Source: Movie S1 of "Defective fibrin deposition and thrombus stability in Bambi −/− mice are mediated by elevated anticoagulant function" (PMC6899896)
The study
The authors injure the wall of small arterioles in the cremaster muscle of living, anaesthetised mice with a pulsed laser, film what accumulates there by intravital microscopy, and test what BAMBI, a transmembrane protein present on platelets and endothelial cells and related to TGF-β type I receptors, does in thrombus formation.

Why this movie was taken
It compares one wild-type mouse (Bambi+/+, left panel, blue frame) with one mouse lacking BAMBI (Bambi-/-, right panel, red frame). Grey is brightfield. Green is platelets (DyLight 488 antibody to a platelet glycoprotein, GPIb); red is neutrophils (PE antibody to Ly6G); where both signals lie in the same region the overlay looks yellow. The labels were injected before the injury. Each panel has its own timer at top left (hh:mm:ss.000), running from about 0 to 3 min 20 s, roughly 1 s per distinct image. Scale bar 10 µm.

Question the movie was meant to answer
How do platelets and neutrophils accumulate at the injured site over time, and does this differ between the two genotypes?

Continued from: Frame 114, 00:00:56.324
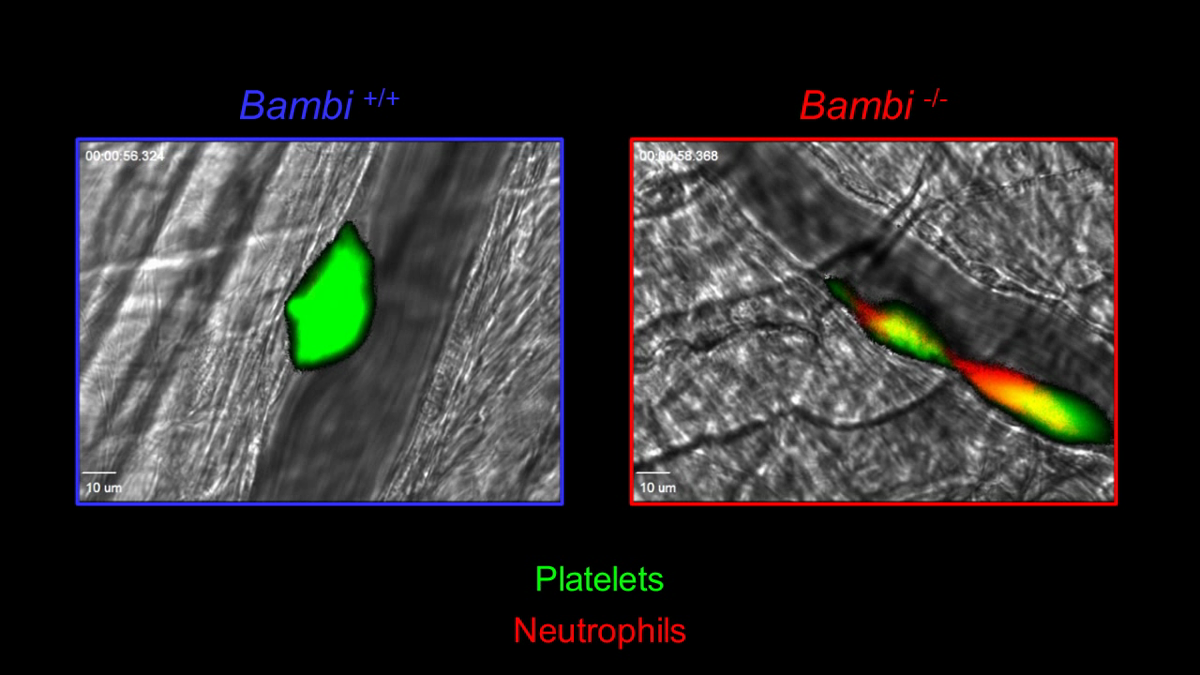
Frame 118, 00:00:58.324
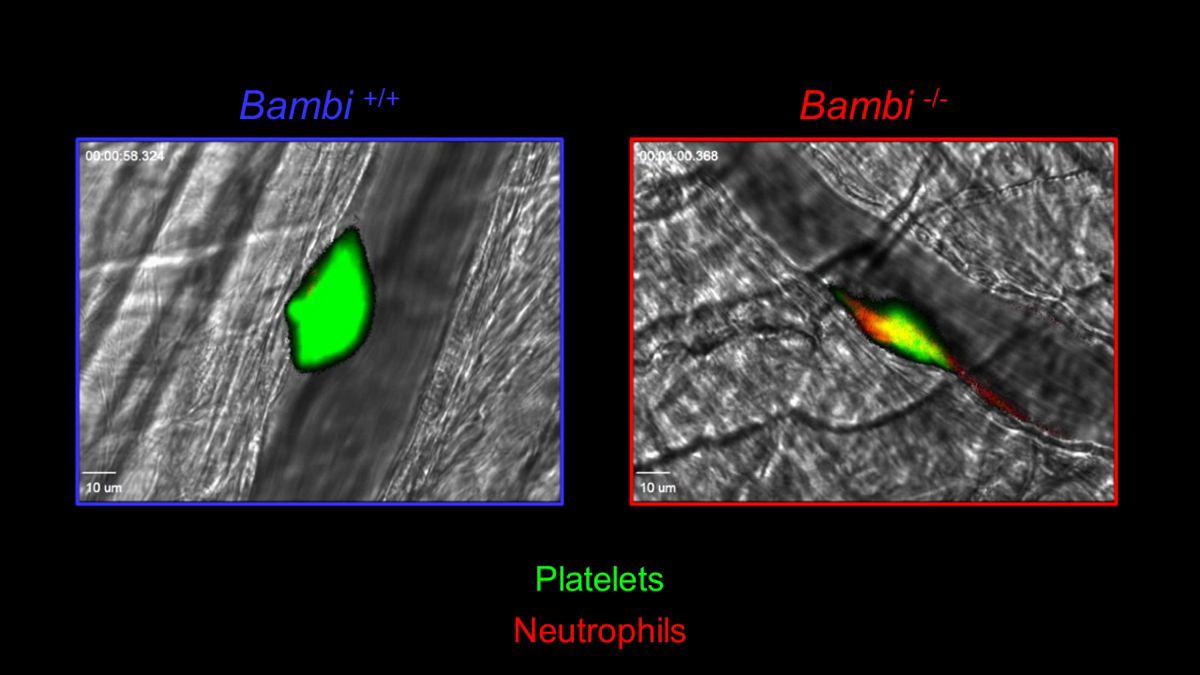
The Bambi-/- injury loses its older, downstream mixed aggregate, probably as a large embolus. Within 2 s, a mass at least 50 µm long disappears at the narrow neck joining it to the upstream aggregate. Its earlier stretching toward the edge of the view was probably the prelude, as drag exceeded its weak attachment, although its exit is not caught. Most of its Ly6G signal goes with the platelets, so I was wrong to call those neutrophils better anchored.

A thin Ly6G trace remains on the vacated wall, perhaps from flattened neutrophils or fragments. Faint speckle on the opposite wall makes background staining or display scaling a real alternative for this trace.

The upstream aggregate holds and becomes richer in platelets and Ly6G, so it may be recruiting both cell types.

The wild-type thrombus barely changes. A faint tint at its wall-facing edge may be its first Ly6G signal, but it must persist to count.

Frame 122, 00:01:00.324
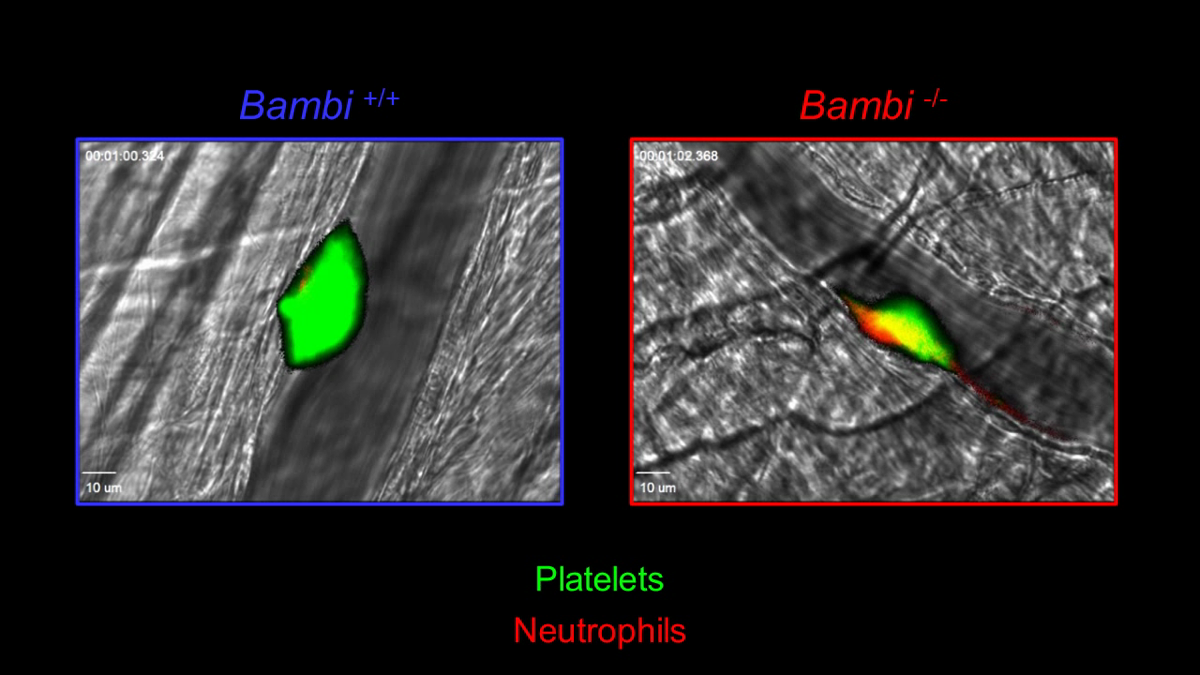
The wild-type thrombus may now be acquiring its first neutrophil signal. The faint Ly6G patch on its wall-facing edge persists, strengthens slightly and moves with the thrombus as the tissue drifts, so it is probably attached. At roughly 5 µm it is smaller than a whole neutrophil: it could be part of a cell wedged between platelets and endothelium, a fragment, or weak wall staining. It shows where anti-GPIb signal is dim, and saturated platelet signal could hide equally weak Ly6G elsewhere, so my "Ly6G-free" should read "no detectable Ly6G". The platelet mass keeps its size.

The surviving Bambi-/- aggregate becomes shorter and rounder over about 2 s. Its thin upstream tip withdraws or is lost over about 4 µm while platelets bulge a little farther into the lumen. Platelet contraction, cell rearrangement or modest recruitment could explain this. Its Ly6G stays richest toward the wall at the upstream end, and the thin trace downstream persists, although speckle on the opposite wall keeps background possible.

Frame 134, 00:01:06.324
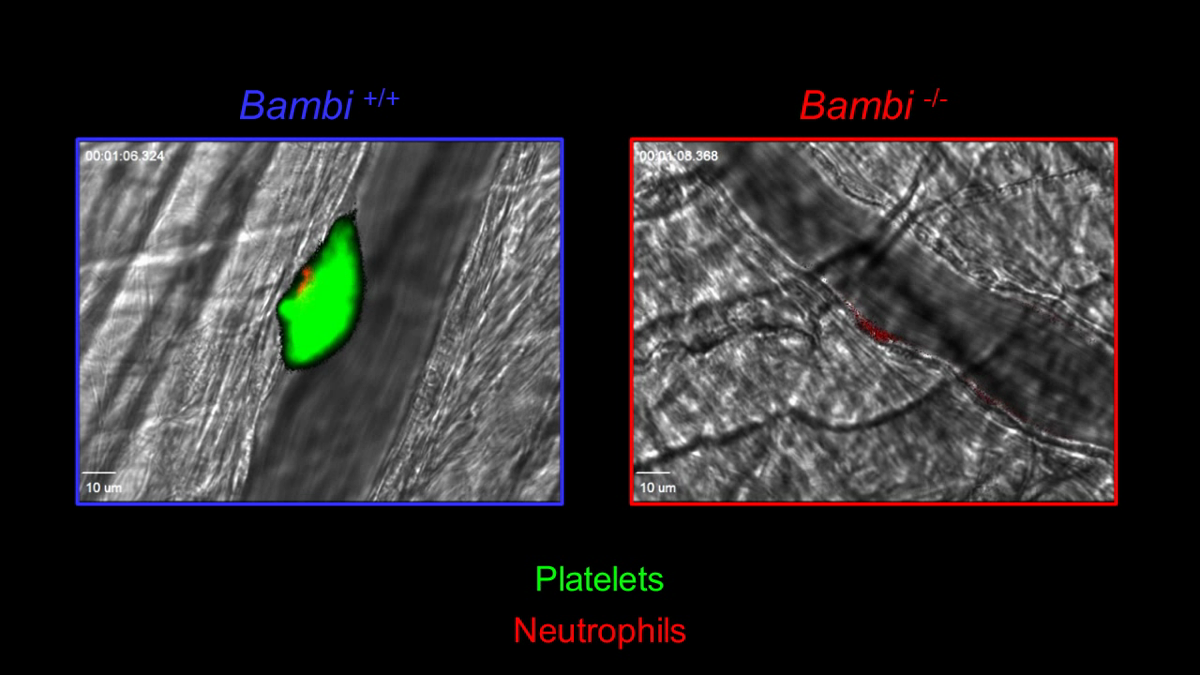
The Bambi-/- thrombus embolises again, leaving its injured wall without detectable platelets. Within 2 s most anti-GPIb signal leaves the mixed aggregate, while Ly6G stays bright and extends as a tail along the downstream wall; within the next 2 s nearly all of both is gone. A faint anti-GPIb haze in the lumen just downstream probably shows platelets streaming away, the most direct support yet for embolism. Platelets may have torn off before the neutrophils, but if the two labels were imaged one after the other, a single departing mass could look the same.

A Ly6G patch about 15 µm long remains at the upstream base for at least 2 s, perhaps a flattened neutrophil or torn fragments. My suggestion that this aggregate was recruiting cells did not foretell stable growth.

The wild-type thrombus stays anchored. Its Ly6G patch strengthens to roughly 8 µm as nearby platelet signal thins, so a neutrophil may be arriving or becoming unmasked.

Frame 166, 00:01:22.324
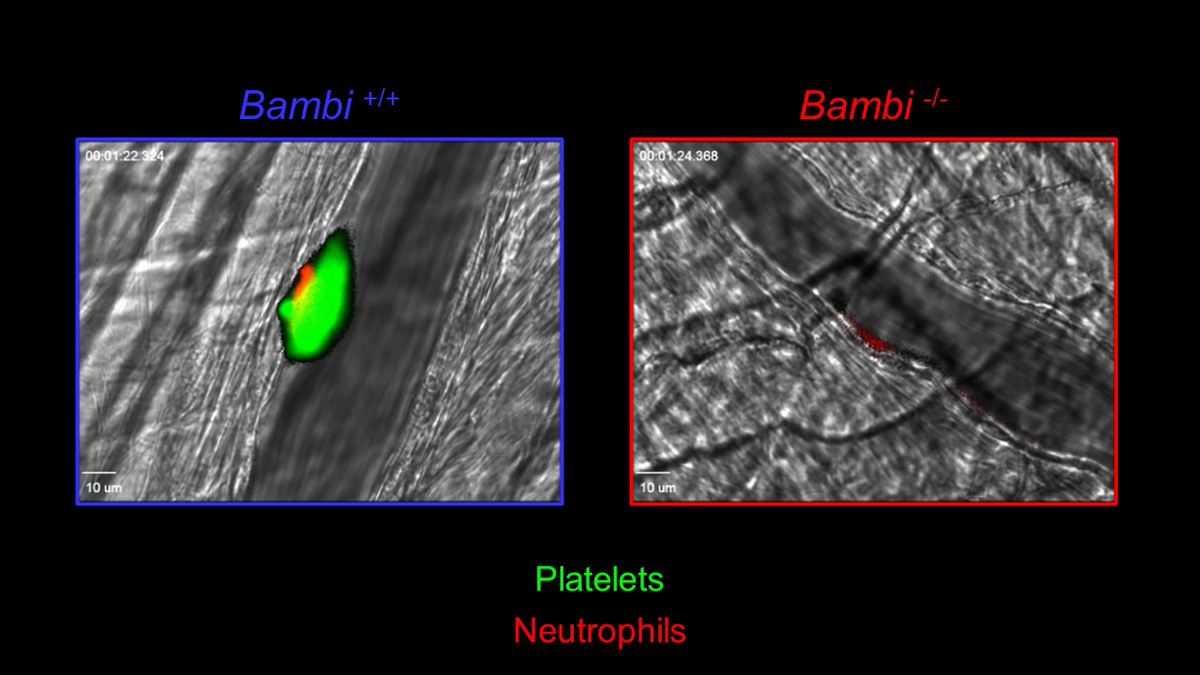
The Bambi-/- injury fails to rebuild a lasting platelet deposit, at least for now. For about 16 s only faint specks a few micrometres across come and go near the ends of the Ly6G patch, whereas the first loss was followed by regrowth within seconds. The wall thus still catches a few platelets but does not hold them: thrombin generation and exposed adhesive ligands may be waning, or attachment may be too weak against flow. A faint dark fringe now around the Ly6G patch resembles the dim rim of labelled thrombi, so sparse platelets may be returning. The patch itself stays about 15 µm long without needing visible platelets, which favours a flattened neutrophil on the wall, though fragments or damaged-wall staining remain possible.

The wild-type thrombus loses more than loose tip platelets. The tip dims and stretches, then shortens by roughly 11 µm within about 2 s, probably as an embolus, while the bright core stays anchored but shrinks by more than a quarter and narrows by about 2 µm. Loss to flow or platelet contraction could do this. Its Ly6G signal meanwhile strengthens and spreads to 10 µm or more, overlapping platelets. That is now large enough for a whole neutrophil, probably wedged against the endothelium and perhaps partly unmasked as platelets thin.

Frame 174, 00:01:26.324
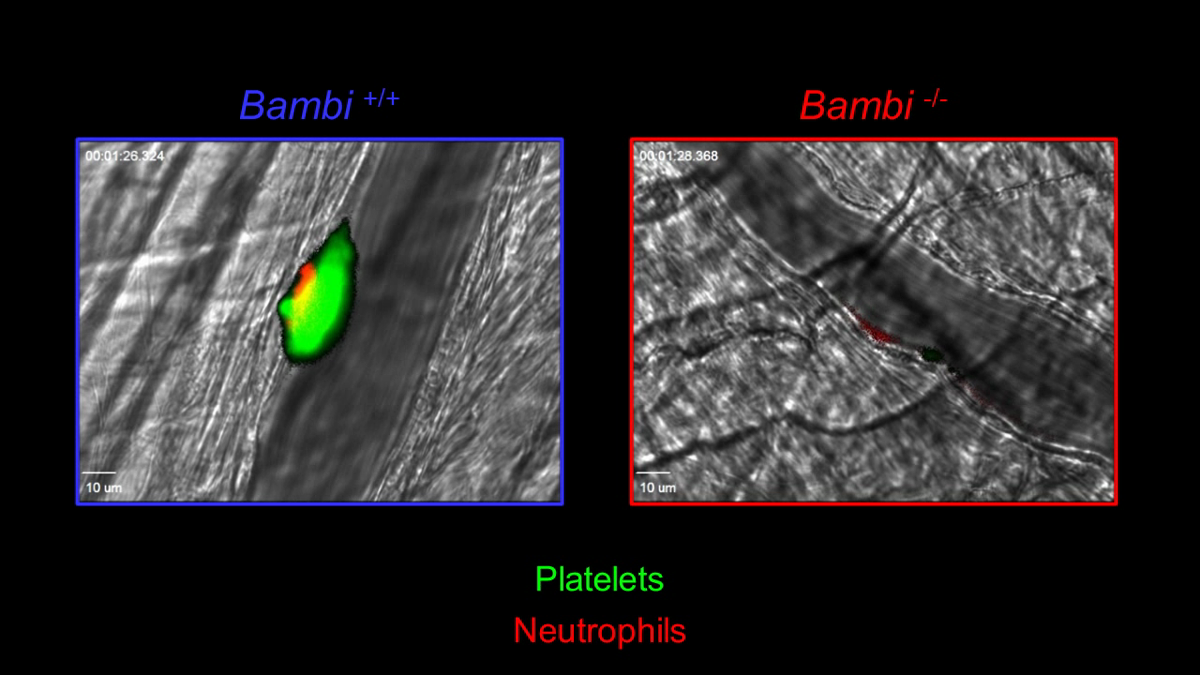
The Bambi-/- injury starts building a platelet deposit that lasts, weakly, about 20 s after the last loss. The sparse deposit just upstream of the Ly6G patch disappears within 2 s, while another appears about 15-20 µm downstream of the patch and strengthens over the next 2 s into a dim focus about 6 µm across. This supports my reading of the dark fringe as sparse returning platelets. They may have slid past the patch, but separate loss and new capture fit equally well. Unlike the earlier specks, this focus persists, so the wall still binds platelets, though probably with less thrombin or ligand than before. The Ly6G patch stays in place but thins and dims, so a flattened neutrophil remains plausible while fragments or wall staining are not excluded.

The wild-type thrombus keeps its anchored core and regrows a dim tip by about 3 µm, probably from loosely held platelets. Its Ly6G signal spreads along the wall-facing side toward the base, overlapping more platelets; a neutrophil may be spreading there, or a second arriving.

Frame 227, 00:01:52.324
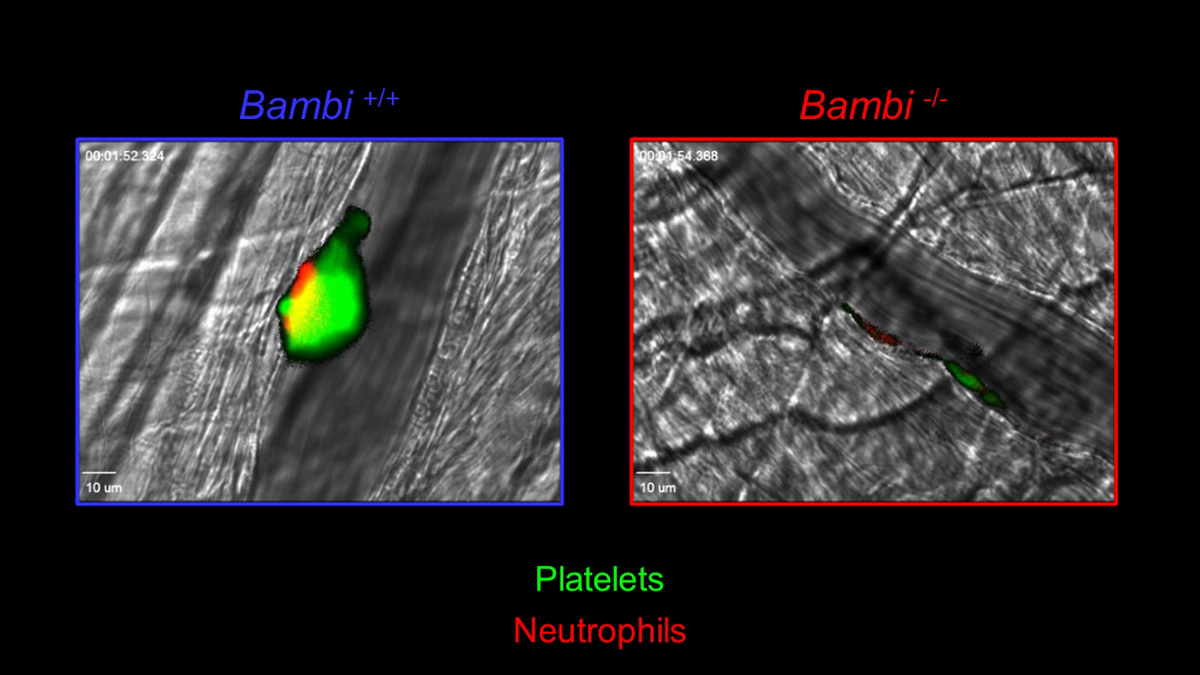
The wild-type thrombus becomes a mixed platelet-neutrophil aggregate and starts to regrow. Ly6G overlap spreads steadily through the wall side to roughly 12 by 18 µm, probably from a spread neutrophil plus new arrivals, though cells are unresolved. The lumen side is equally bright in platelets but shows no Ly6G, which argues against bleed-through. For about 16 s the bright platelet core still dims slightly; it then brightens and the whole thrombus ends about 6 µm wider and a quarter larger in area, so net capture has resumed after a long decline. The tip dims, stretches and necks into a knob, probably loosely bound platelets under drag; it is still attached.

The Bambi-/- injury runs a weaker cycle of growth and loss. Platelets form a strip beside the Ly6G patch, peak as a small bulge about 15 s into the interval, then fade. Over the last 6 s a focus just downstream lengthens away from the patch into a deposit about 20 µm long, so platelets are probably sliding along the wall or adding at its downstream end. The wall thus remains adhesive. Ly6G strengthens with the platelets and dims after them, but stays put, consistent with neutrophils anchored to the wall.

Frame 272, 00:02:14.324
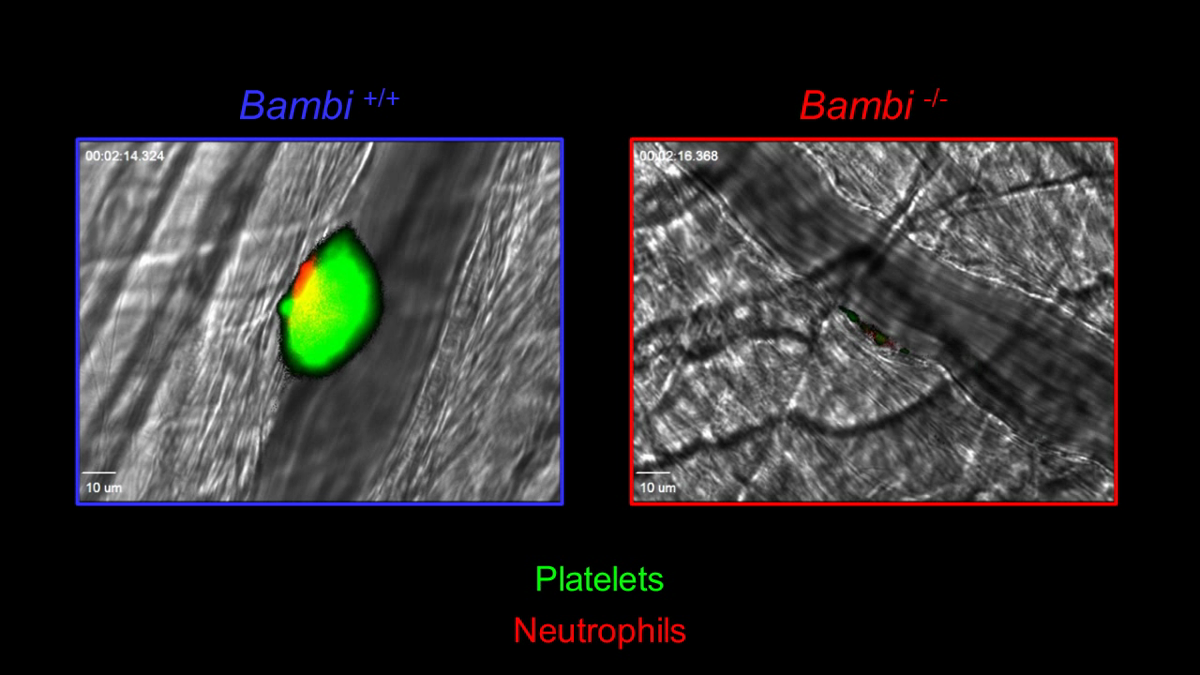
The wild-type thrombus regrows strongly while shedding its weakest part. The necked knob thins and stretches for about 4 s, loses about 6 µm of length within the next 2 s and is then gone, probably as another micro-embolus, although it could have been drawn back into the mass. Platelets fill in the formerly dim neck and extend the core by roughly 3-4 µm into the lumen and toward the base. Total area rises by about a quarter and the bright core by more than half. Contraction and fibrin may be strengthening it, but neither is labelled. Ly6G overlap now spreads wider but fainter through the core, most intense on the wall side, while the small exposed spot near the base disappears; added platelets may be masking it.

The Bambi-/- injury loses nearly all of its downstream platelet deposit within 2 s. Platelets then thicken briefly over the Ly6G patch. A dim round clump also settles about 30 µm downstream, projecting over the lumen a few micrometres off the visible edge, and stays at that spot for about 8 s while it fades. That is too long for a free embolus in fast flow, so it was probably tethered or stuck to the wall out of focus. Only sparse platelets and dim Ly6G remain. The fading patch weakens my case for stably anchored neutrophils.

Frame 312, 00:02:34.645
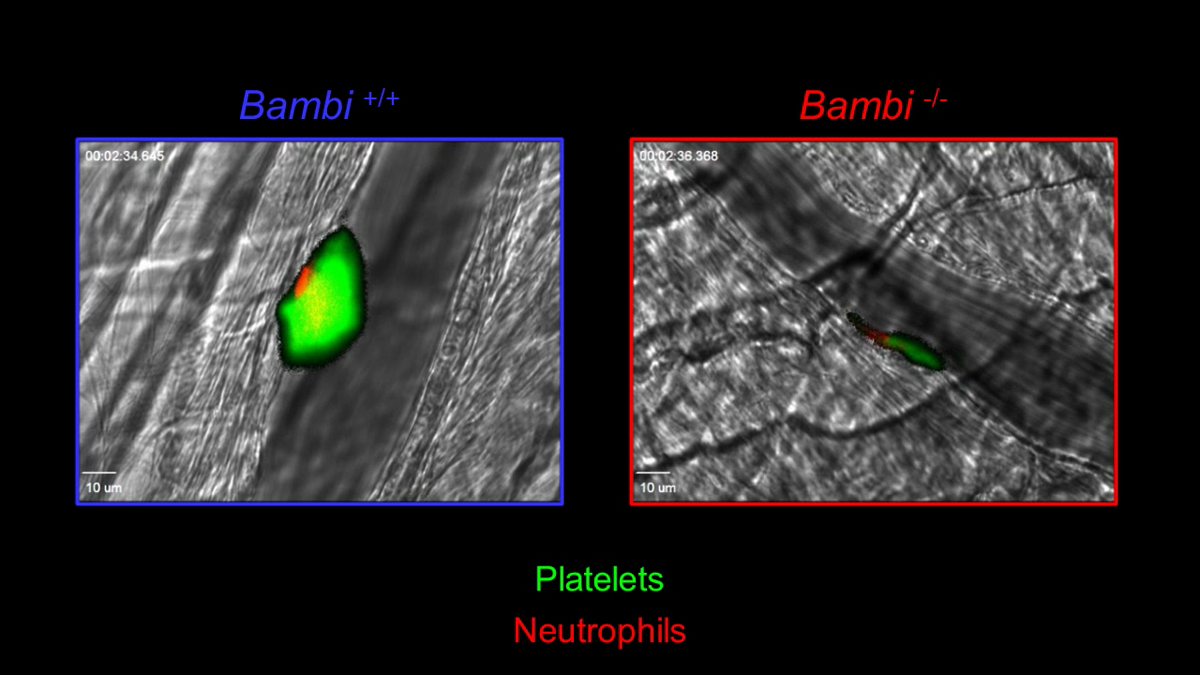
The wild-type thrombus keeps its anchored core but exchanges platelets along its lumen-facing shell. It narrows by about 3 µm within 4 s as its tip draws out to a point, regains that width over the next 10 s, then loses about 4 µm again, ending with about a fifth less area. Repeated loss and capture of loosely held platelets explains this best, with contraction or flow-driven reshaping as alternatives. The wall-facing Ly6G strip persists but shrinks, and its overlap with platelets fades even as the mass thins, so masking by added platelets is less likely; neutrophils may be leaving or moving out of focus.

The Bambi-/- injury enters another growth phase. Dim platelet foci reappear on either side of the Ly6G patch, and those downstream gradually build a wall-hugging deposit about 20 µm long. A dim round clump lodges just beyond its downstream end for about 4 s and then goes, so capture and loss still run side by side. Ly6G brightens again and stays at its upstream end, supporting anchored neutrophils that fluctuate in signal rather than steadily disappear. The wall clearly remains adhesive, although durable retention is unproven.

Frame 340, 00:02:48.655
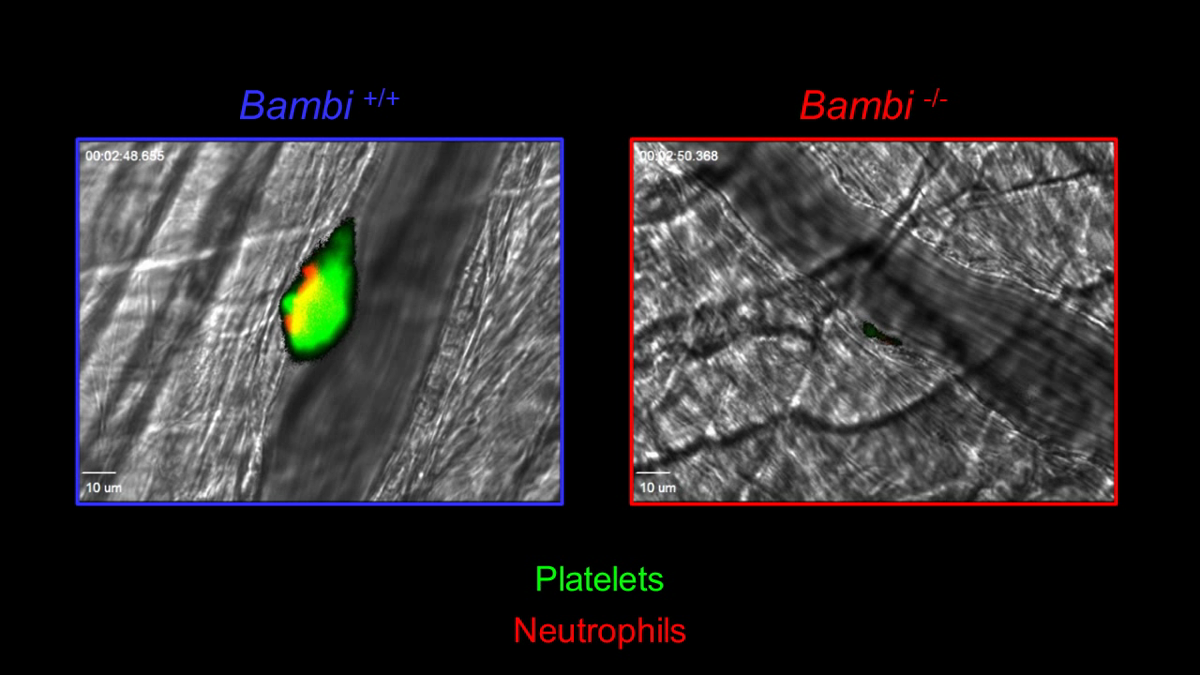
The Bambi-/- injury completes another cycle of growth and sudden loss. Over about 8 s its platelets fill in from the downstream deposit across the Ly6G patch, forming a bright mass about 35 µm long that bulges into the lumen and tapers downstream. After a brief hold, all of it but a faint trace disappears within 2 s, probably as an embolus, though its exit is not seen. Captured platelets apparently build mass faster than they gain anchorage. A faint Ly6G trace stays at the upstream base, and within the next 2 s dim platelets show there again, making a remnant about 12 µm long; a few neutrophils or fragments may be fixed there, while most of the Ly6G signal goes with the platelets.

The wild-type thrombus draws its tip into a knob, then a thin point, narrows by about 4 µm and loses about a fifth of its area, core included, yet it stays anchored. Ly6G overlap returns strongly along the wall side to the base within about 4 s, so my suggestion that neutrophils were leaving is weakened; unmasking by platelet loss, a focus shift or new arrivals fit better.

